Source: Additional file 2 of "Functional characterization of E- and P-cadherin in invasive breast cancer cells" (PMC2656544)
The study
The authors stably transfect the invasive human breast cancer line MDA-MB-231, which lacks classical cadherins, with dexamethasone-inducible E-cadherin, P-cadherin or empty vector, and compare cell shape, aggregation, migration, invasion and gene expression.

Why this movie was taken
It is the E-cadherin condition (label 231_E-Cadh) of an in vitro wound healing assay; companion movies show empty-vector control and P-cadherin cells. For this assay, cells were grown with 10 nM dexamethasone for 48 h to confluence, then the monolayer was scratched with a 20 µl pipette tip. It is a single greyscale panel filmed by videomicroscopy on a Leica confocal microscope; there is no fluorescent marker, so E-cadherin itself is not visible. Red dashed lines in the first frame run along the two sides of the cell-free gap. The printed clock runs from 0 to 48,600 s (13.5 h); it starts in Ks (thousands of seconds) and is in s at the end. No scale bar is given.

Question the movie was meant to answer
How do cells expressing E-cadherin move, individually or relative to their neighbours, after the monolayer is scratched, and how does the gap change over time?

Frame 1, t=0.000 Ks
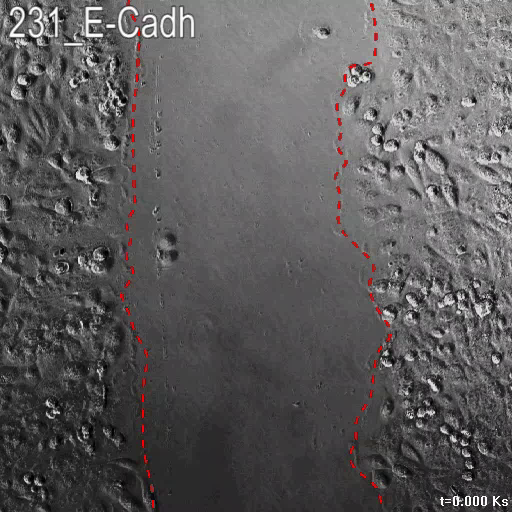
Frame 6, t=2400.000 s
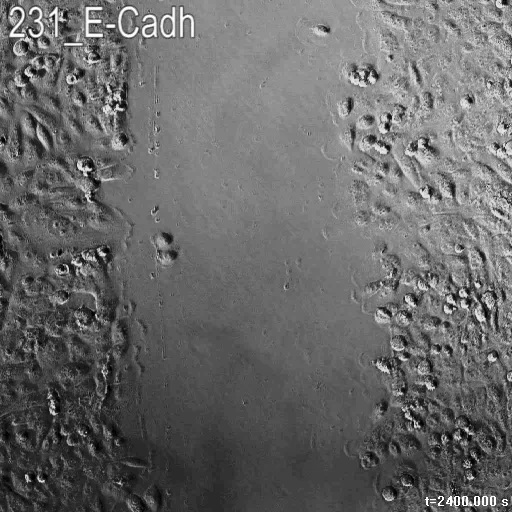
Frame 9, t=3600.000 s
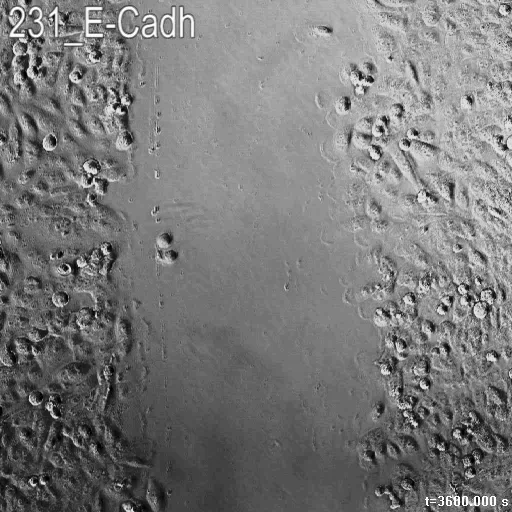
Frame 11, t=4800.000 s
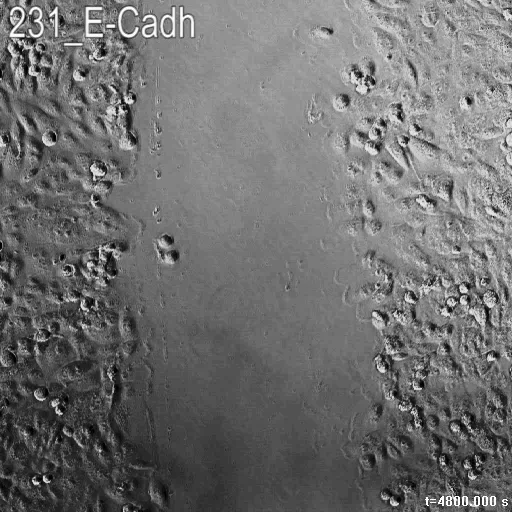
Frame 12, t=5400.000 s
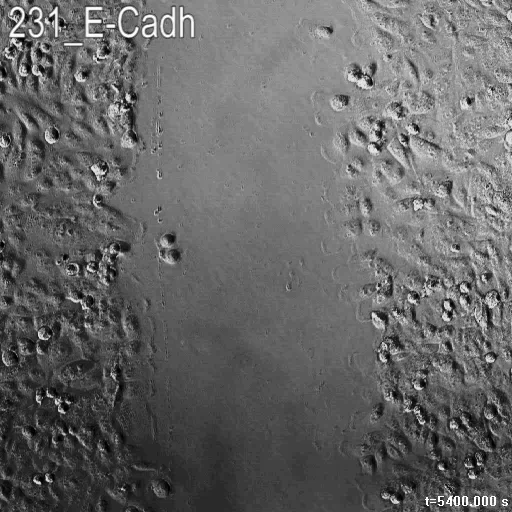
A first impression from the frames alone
A rounded pair stays put for about 5 h, then appears to spread and travel after the sheet reaches it. Seen: the pair stays round and stationary in open space while edge cells nearby spread. The front reaches and envelops it around 15600-18600 s. The spheres then shift gapward with the margin and remain round until about 26400 s. At 27600-30000 s the cells at that place are flatter, elongated and edged by a thin front. The notes record the envelopment but not this later change. Inference: contact with the sheet, its matrix or E-cadherin junctions may have rescued spreading in dormant cells. Delayed recovery from scratch damage, or replacement by different edge cells, are alternatives.

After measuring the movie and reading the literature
Stranded round cell pair later spreads and migrates
Two round cells left in one scratch wound stayed put and blebbed for about six hours, then flattened and crawled forward with the advancing sheet, but one lone cell in each companion movie also flattened with no visible cell contact, so contact is not shown to be the trigger.

What cannot be settled comes first: whether the sheet caused the spreading. There is one pair, in one E-cadherin movie, with no cadherin marker and no unreached E-cadherin cells for comparison.

What is seen is clear. A scratch left two touching round cells beside the left edge. Both (2 of 2) can be followed in every distinct frame through frame 75, never jumping more than 4.3 pixels, and each sphere turns directly into a spindle. They hold their position across the gap for about 6 h, then run gapward from frame 46 at 11-15 px/h. The lower cell's aspect ratio climbs from about 1.2 to above 2 by frame 54; the upper one's is noisier. The upper becomes one of the foremost edge cells, though both round up again later. Stage drift is small and repeated frames were removed.

Two details need changing. The pair is not dormant: it starts slightly flattened, rounds further over about two hours, and blebs. And the sheet reaches it at about 7,800-9,600 s, not 15,600 s, so roughly four hours separate touch from elongation.

The companion movies argue against contact as a required trigger, with one cell each. In empty-vector cells an isolated round cell flattens at about three hours with no visible neighbour contact. In P-cadherin cells a lone gap cell rounds, spreads and elongates alone. Both have limits: the first took half the time, and at the loosest threshold its mask joins a large region, so a very thin contact is not excluded; the second was rounded only briefly. Conversely, several rounded cells on the same E-cadherin margin stay wholly or partly round for hours in contact, as do some control cells.

The best reading, about 60%, is a reversible rounded phase ending on the cells' own clock. The sheet may help, and for an hour or so may carry them. Cause and mechanism are untested.

The paper does not mention the event: its text and Figure 3 treat single-cell versus cluster migration and closed area; Figures 1 and 2 and two supplements concern other assays. The nearest paper opened, PMC6414319, describes blebbing then spreading in freshly plated cells. PMC3055898 shows Rac1 being quickly suppressed after cadherin contact without spreading, so E-cadherin contact does not simply predict spreading. What remains new is the wound setting and long pause. A fair test would place rounded E-cadherin cells at varied distances from an edge, with and without blocking antibody.

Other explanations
A. Sheet contact, its matrix or E-cadherin junctions trigger spreading (about 25%). For: order of events in 1 of 1 pair; movement starts at frame 46 with the front around them. Against: the 4 h lag, 2 of 2 companion movies with spreading without visible contact, contacted cells that stay round. A permissive or accelerating role is not excluded.

B. Passive carriage by lamellae beneath before spreading (about 40% for frames 46-52 only; compatible with the main reading). For: 11-15 px/h while roundish. Against: own thin fronts by frames 57-63.

C. Slow post-mitotic pair (about 10%). For: two equal touching spheres. Against: a division just below goes from round to re-flattened in about frames 58-66; the pair's own division was not filmed.

D. Replacement by edge cells (under 3%). Against: continuous tracking.

E. Drift, focus or duplicate-frame artefact (under 3%). Against: checks.

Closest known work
Nearest opened: PMC6414319 (passages). Freshly plated human embryonic stem cells bleb dynamically, and when blebbing stops they attach and spread, typically within about an hour; other cell types bleb less. Same: a live blebbing round phase that ends in spreading, no sheet needed. Different: passaged cells, faster, no wound. Left as new: only the setting (a pair stranded in a scratch) and the roughly 6 h pause.

PMC3055898 (passages): in MDCK, Rac1 activity is high at first contact and suppressed within 5 minutes when spreading is excluded; on a substrate Rac1 activity rises with contact plus spreading, and the authors note spreading alone can raise it. It does not supply a simple contact-causes-spreading mechanism, nor exclude one. No stranded cells.

PMC4807848 (passages): rounded cells store surface in bleb-like protrusions. Same: reserve for later shape change. Different: modelling and electron microscopy.

PMC2656544 (source): the movie, without the event described. Eight title and abstract searches gave no wound-stranded re-spreading; this is not proof of absence.

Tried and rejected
Replacement by sheet cells: rejected by full-rate tracking. Dead or dormant cells: rejected by blebbing and shape change. Image artefact: rejected. U's aspect ratio as onset marker: too noisy, because the integration stretches round cells along the shear axis. Automatic body area: nearly constant, since it misses the thin lamella. Nearest-object distance: depends on threshold and debris, kept only as support for the images. P-cadherin clock: the crop examined was unreadable, so its times are given as frames only.

